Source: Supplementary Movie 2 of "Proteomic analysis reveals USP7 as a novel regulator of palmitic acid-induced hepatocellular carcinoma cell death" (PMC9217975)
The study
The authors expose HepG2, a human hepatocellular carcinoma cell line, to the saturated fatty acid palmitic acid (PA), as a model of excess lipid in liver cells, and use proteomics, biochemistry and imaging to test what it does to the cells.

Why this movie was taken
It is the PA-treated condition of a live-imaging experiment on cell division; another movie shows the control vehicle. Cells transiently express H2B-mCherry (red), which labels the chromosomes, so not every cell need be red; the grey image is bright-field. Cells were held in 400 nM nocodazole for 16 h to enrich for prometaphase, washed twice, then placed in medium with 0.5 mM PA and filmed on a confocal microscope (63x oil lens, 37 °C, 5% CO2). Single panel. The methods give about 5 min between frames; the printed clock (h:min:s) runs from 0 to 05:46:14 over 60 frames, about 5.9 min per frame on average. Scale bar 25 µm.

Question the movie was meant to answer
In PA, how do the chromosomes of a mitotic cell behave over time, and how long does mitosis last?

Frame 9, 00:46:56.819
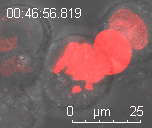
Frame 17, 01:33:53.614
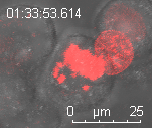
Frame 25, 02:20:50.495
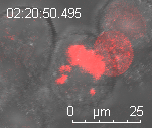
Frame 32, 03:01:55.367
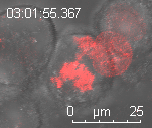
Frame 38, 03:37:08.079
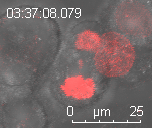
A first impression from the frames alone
Anaphase starts after about 70 min of stable partial alignment, with polar stragglers still present. Seen: a plate is present by 94 min and keeps its shape to 164 min while clumps stay outside it. It splits by 176 min, with at least the outermost clump still separate. The straggler pattern shows no obvious resolution before the split, although the clumps nearest the plate disappear into the chromatin around the transition. Known: unattached kinetochores hold the checkpoint on, but syntelic or membrane-enclosed chromosomes can fail to sustain it, and long arrest can erode it. Inference: either the stragglers were attached and silent, or the checkpoint ran down. A delay that ends without correction is more informative about PA than delay alone.

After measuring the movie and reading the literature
Cell divides with chromosomes still off the plate
In one of five dividing cells filmed in palmitic acid, clumps of chromosomes stayed off the plate for about an hour and the cell then separated its chromosomes anyway, with the outermost clump still unjoined.

What cannot be tested comes first: no checkpoint, cyclin, kinetochore or spindle marker and no z-stack exists, so why anaphase was allowed is open.

What is seen is real but is 1 of 5 palmitate mitotic cells. From 1 h 52 to 2 h 44 the plate of the central cell holds about 16 by 8 um and a steady tilt. Detached clumps persist throughout, 12-25% of red area depending on threshold, with no significant trend. The '70 min' of stability is generous: at 94 min the plate is still ragged, and saturation plus bleaching exaggerate its sharpening. About 53 min is secure.

The plate loosens at frame 30 and two sets are resolved at frame 31. At frame 30 the outer clumps are still about 7 um from the plate, having drifted slightly outward; two remain separate at frame 31 at the middle threshold, though none at the lowest. They join when the lower set reaches them. Not every straggler was static: the lone lower-right clump approaches the plate from frame 26, and the inner ones lean that way. The claim therefore holds for the outer clumps only.

The sets are about 14 um apart by frame 34, similar to control though about one frame slower, and an hourglass cell with two nuclei follows. This favours late anaphase over cohesion fatigue; that is inference from shape and timing.

The one scorable vehicle cell has no detached clump and splits by 27 min. No other movie repeats the event clearly: movie 4 keeps clumps for hours and ends in unequal masses without a resolvable split, movie 3 shows no plate-to-anaphase sequence, and a dim palmitate neighbour divides promptly.

A fading checkpoint (about 0.45) and attached, silent chromosomes (about 0.3) predict the same H2B picture. The 16 h nocodazole block also causes misalignment, although vehicle cells shared it and had fewer defects. The event thus does not say more about palmitate than the delay alone does.

The source shows this same cell with its unaligned chromosomes arrowed and plots the defects and delay, but skips the frames of onset. The nearest opened paper, PMC9066052, describes delay, Mad2 loss and anaphase with uncorrected chromosomes; a fly mutant does likewise with slow cyclin B loss. What remains new is the setting: a known behaviour in one palmitate-treated cell.

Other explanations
1) Stragglers attached to the lower pole and silent, so the checkpoint was satisfied: about 0.3. For: one-sided, pole side, absorbed by the lower set, one clump mobile. Against: a delay of nearly an hour suggests some signalling. H2B cannot separate this from the leading view.
2) Stragglers joined the plate in another plane just before the split, or the outer clumps are acentric fragments: about 0.15. For: the right-hand clump does approach, and gammaH2A.X is raised in PA. Against: outer clumps are 7.3 um off at f30.
3) Cohesion fatigue: about 0.1. Against: coherent split within one to two frames, sets 14 um apart by f34, furrowing, two nuclei. For: anaphase is about one frame slower than in control.
4) Nocodazole carry-over as the upstream cause (not exclusive of 1-3): not excluded; vehicle cells had the same block and about 20% show congression defects against about 75% in PA (Fig. 5B).
5) Bleaching or saturation: explains the apparent plate sharpening only.

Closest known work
Nearest: PMC9066052 (opened), RPE-1 and DLD-1 cells: misaligned chromosomes delay mitosis (median 66 against 27 min), Mad2 is lost without congression, anaphase proceeds, missegregation and micronuclei follow. Same sequence; differs in cause (CENP-E inhibitor washout), ER and Mad2 imaging, no palmitate. PMC4058087 (opened): fly cenp-meta neuroblasts enter anaphase with Mad2/BubR1-positive polar chromosomes after slow cyclin B loss; same outcome, different organism and time scale. PMC6359495 (opened): late alignment raises lagging chromosomes in cancer lines; there alignment is completed first. PMC9217975 (source, opened). What is left as new: only the setting, one palmitate-treated HepG2 cell, and the frame-level timing. Four lipid or palmitate mitosis searches gave no palmitate straggler-anaphase paper (titles and abstracts only).

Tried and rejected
My first summary, that all stragglers stay put, was wrong: group tracking shows the lower-right clump moving to the plate from f26, so the claim is narrowed to the outer clumps. Plate area rejected as a measure of compaction (saturation, bleaching). f17, f18 and f25 left out of trend fits (fused masks or plate still forming). Daughter red ratio rejected as DNA content (drifts 1.5 to 3.2). Single-clump identity tracking not attempted, as clumps merge and split. Upper-set positions are biased because a neighbour nucleus overlaps and was masked. A check returned too few hits and is not used as evidence of absence.

